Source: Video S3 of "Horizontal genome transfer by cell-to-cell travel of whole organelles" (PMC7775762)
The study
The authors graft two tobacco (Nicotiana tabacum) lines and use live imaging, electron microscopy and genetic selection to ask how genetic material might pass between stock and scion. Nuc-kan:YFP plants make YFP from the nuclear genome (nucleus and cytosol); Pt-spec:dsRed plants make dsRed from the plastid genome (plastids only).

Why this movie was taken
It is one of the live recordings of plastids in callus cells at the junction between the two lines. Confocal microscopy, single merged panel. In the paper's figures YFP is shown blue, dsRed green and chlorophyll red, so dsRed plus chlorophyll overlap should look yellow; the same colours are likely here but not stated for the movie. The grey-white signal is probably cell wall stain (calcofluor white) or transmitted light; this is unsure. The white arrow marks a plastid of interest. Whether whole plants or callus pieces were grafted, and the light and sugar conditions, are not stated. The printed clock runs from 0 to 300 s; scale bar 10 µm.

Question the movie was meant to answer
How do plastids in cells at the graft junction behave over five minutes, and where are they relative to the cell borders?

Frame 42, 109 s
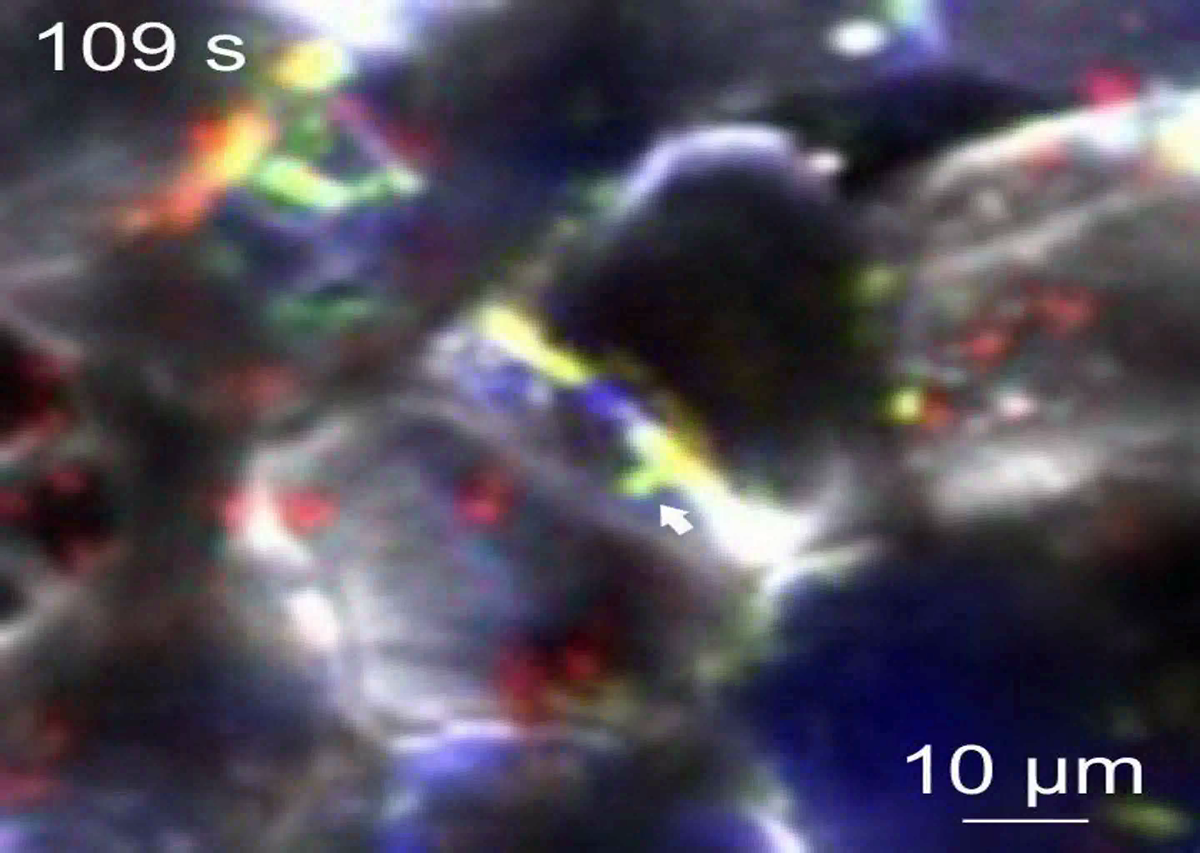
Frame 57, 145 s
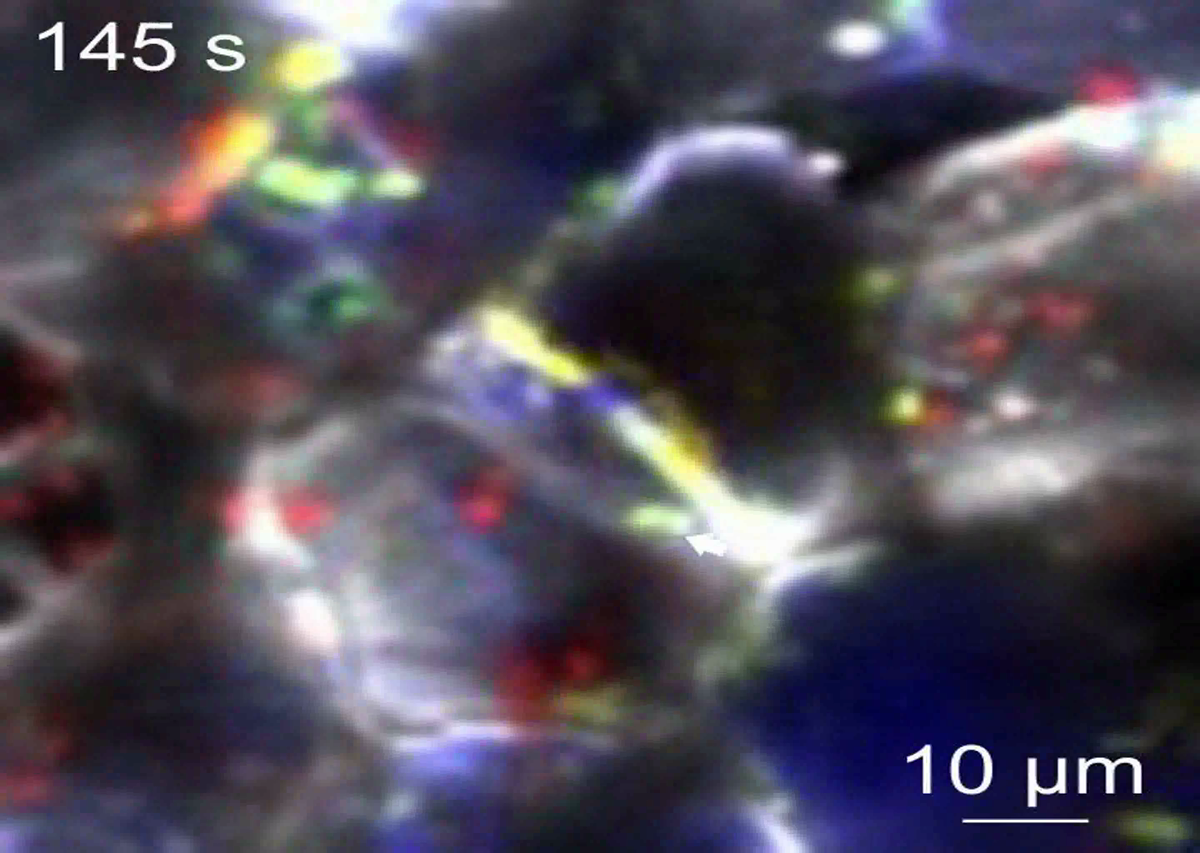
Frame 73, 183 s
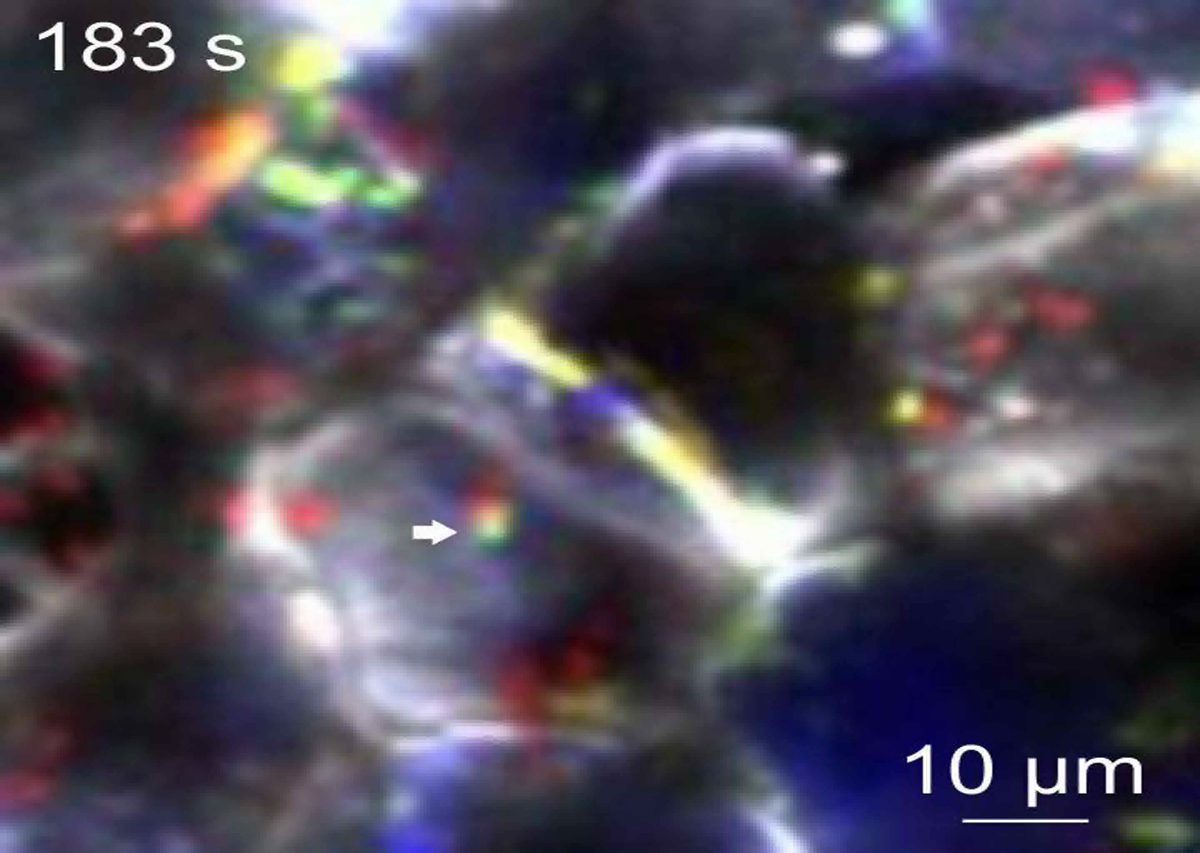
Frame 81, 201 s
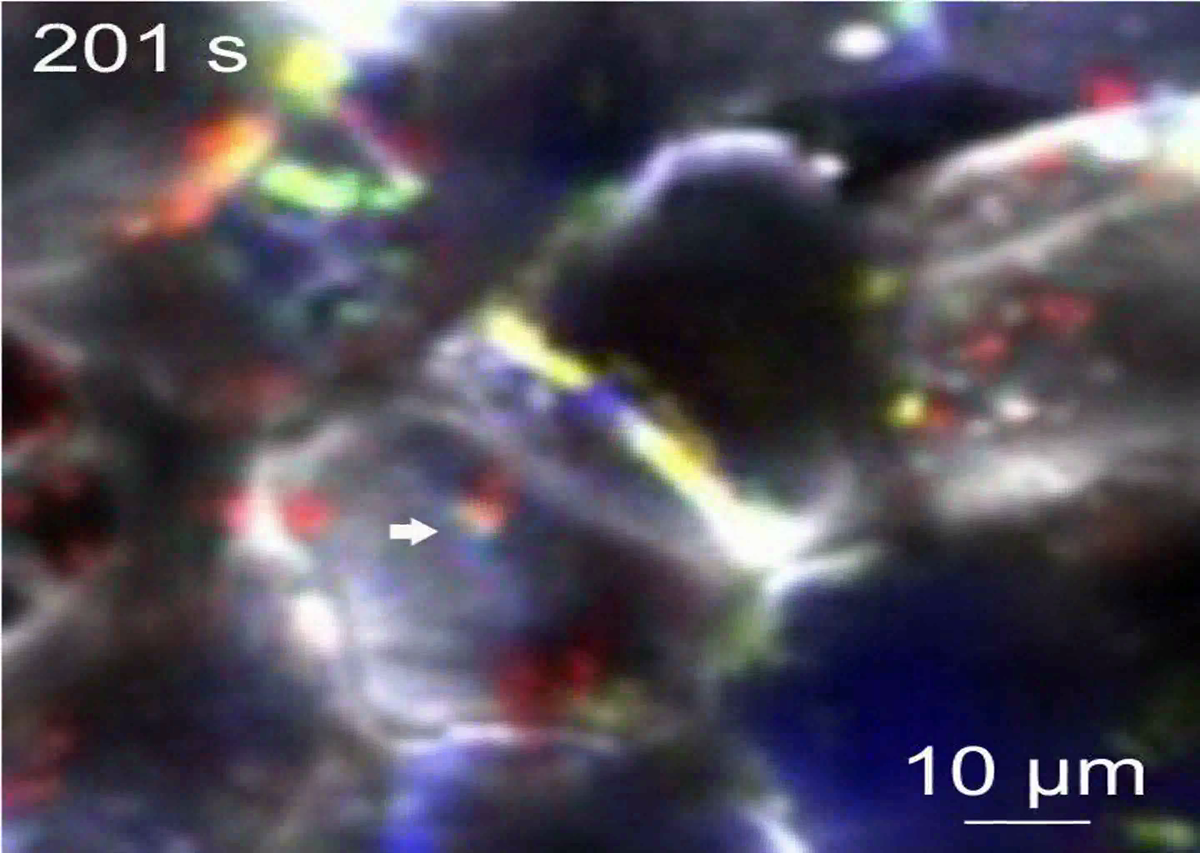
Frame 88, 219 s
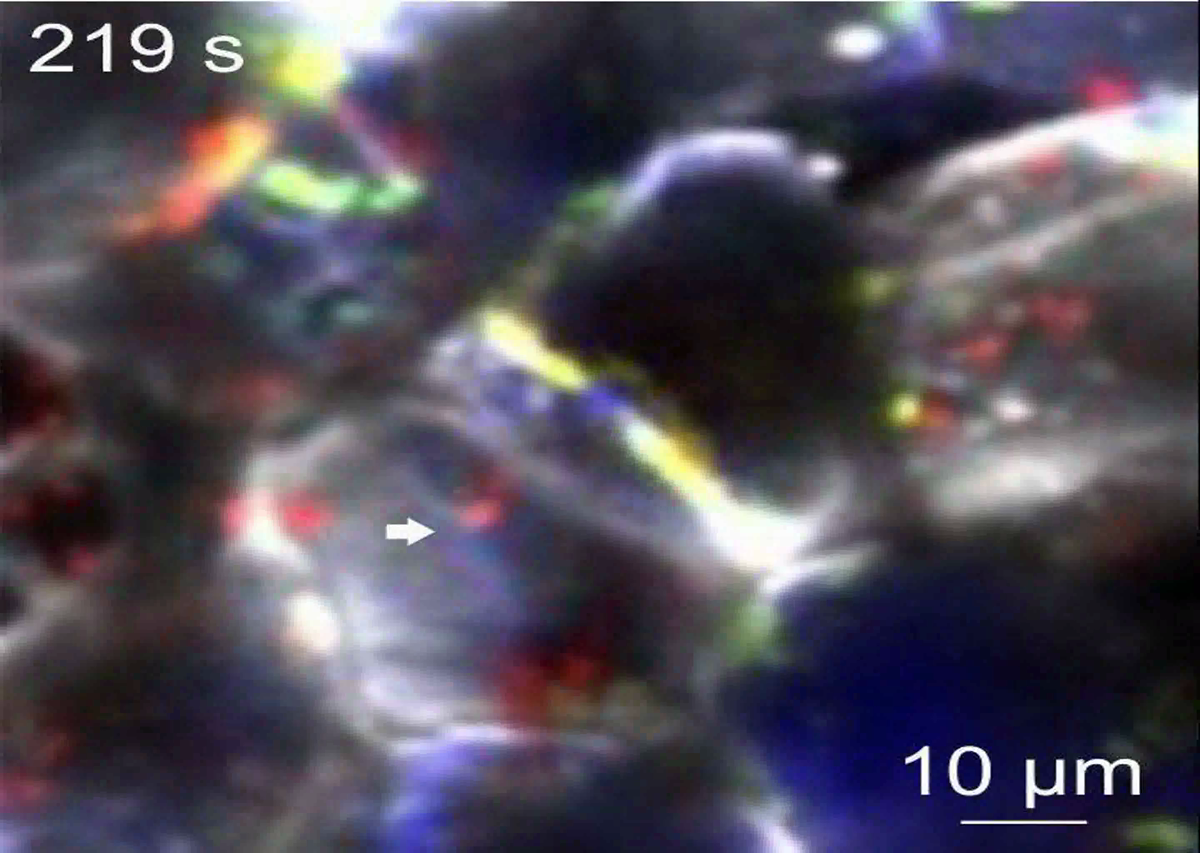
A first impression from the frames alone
An intact dsRed plastid passes a fixed cell outline in one continuous run. Seen: the marked plastid lies across the pale boundary at about 147-159 s, is inside the neighbouring cell's outline at 165-174 s, and stays there. The boundary and the border plastids keep their places. Established: plasmodesmata are far too narrow for a body 4-5 µm long. Inference: either the wall has a micrometre-scale opening here, or the plastid passed above or below the wall inside one cell. This is the central event, and one plane cannot decide it.

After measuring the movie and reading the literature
Plastid crosses cell outline: the paper's own result
In one recording, one glowing plastid in grafted tobacco callus moves over the pale outline between two cells in under half a minute; the authors published this event as cell-to-cell plastid transfer, but the single-plane movie shows no hole in the wall and cannot rule out passage above or below it.

What cannot be tested comes first: the movie has one plane, no z-stack and no membrane marker. It shows 1 plastid crossing 1 projected outline; whether it went through a wall is not shown.

The first reader's observation largely holds. The body rests on the pale band until about 150 s, leaves it by about 162 s and lies inside the next outline at 165-174 s. The field shifts by less than 0.2 µm meanwhile, and positions overlap from frame to frame, so drift or a splice does not explain it.

Two details need changing. The passage is uneven: the plastid waits at the border, leaves at 0.17-0.5 µm/s, reaches nearly 1 µm/s inside, then slows beside a red plastid. Nor is it seen to stay: its signal fades from about 183 s and is not recognisable from about 225 s. It may have left the plane; bleaching was not tested.

The reader named an opening, or a path above or below the wall, and said one plane cannot decide. That caution is right, though cells already joined are a third option. The signal falls to about 40% just inside the outline and then recovers. Depth movement is likely, but the reference plastids also dropped by about 14% beforehand, and fast motion may contribute. The band is wider than 1.2 µm in 6 of 7 usable profiles, against about 0.5-1.0 µm for the wall in S5, as a tilted wall would be. A yellowish patch lies in the recipient outline from the start: either layers overlap or donor plastids were already there. No gap is visible, a weak negative.

Repeats are few. Three marked movies are two sites, because S4 shows the same place as S3. A plastid is followed continuously across an outline in 1 of 3: S4's body brightens in place and S5's is lost for part of its path.

The source paper reports this event as a main result in Fig. 8B, with the wall drawn as a dotted line. Its electron microscopy shows openings up to 1.5 µm in other cells of such tissue; the body here images at 2.0-2.9 µm wide, so it would have to squeeze, or blur inflates it. Figure times disagree with the movie clock. Beyond the source, plastids inside wall channels are known from fixed tobacco meiocytes.

I put transfer through an opening at about 55% for this event, mostly on the paper's other evidence. Nothing in the event is new; what remains is a limit on what S3 shows.

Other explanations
1. Passage over or under a tilted wall, within one cell under or above the other outline: about 33%. For: dip and recovery, later fade, broad band, and a faint yellow patch, probably dsRed plus chlorophyll, in the recipient outline from frame 1 (G-B up to about 50), so donor-type signal already overlaps it. Against: the plastid is bright while on the border and comes to lie against a recipient plastid, though perhaps only in projection. Untested: depth.
2. Cells already joined by an earlier opening or partial fusion, so that the run is ordinary streaming: about 10%. For: the early patch; 0.8-1.0 µm/s fits organelle streaming (established knowledge); the Discussion allows partial fusion, mainly for nuclei. Against: no direct sign of fusion. Untested: cytoplasmic continuity.
3. Artefact (drift, splice, swapped objects): about 2%. Tested and came out against: shift under 0.2 µm, overlapping positions from frame to frame.

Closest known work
PMC7775762 (opened; the source and nearest paper): the same event, published as its result. Left as new: nothing in the event itself; only cautions about this recording (pause, dip, fade, S4 at the same site).
PMC8138938 (opened in passages): fixed tobacco male meiocytes with cytoplasm-filled wall channels, plastids seen inside one. Same: plastids in wide wall channels. Differs: no graft, not live.
PMC11577957 (opened in passages): goji-tomato grafts with transfer of circular nuclear DNA; whole-organelle transfer excluded there.
PMC3289365 (Thyssen et al. 2012, 'Cell-to-cell movement of plastids in plants'; title from the reference list): not in the open collection, content not checked.

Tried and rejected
Drift or splice: rejected for frames 57-73. Gap in the band: none seen, but no positive control and a blurred band, so not evidence of absence. Band width: 1 of 7 usable S3 profiles (0.64 µm) was as narrow as the S5 wall, and 2 of 9 failed. S4 as an independent repeat: rejected. YFP from blue excess: weak, mixed with the grey stain, absent in the dark part of the recipient. Early yellow patch: a first fixed box missed it (G-B negative), a wider search and the map found it. Brightness dip: reference and peak values are not fully in step. Bleaching not tested. Literature: six searches found no independent live-imaging repeat.

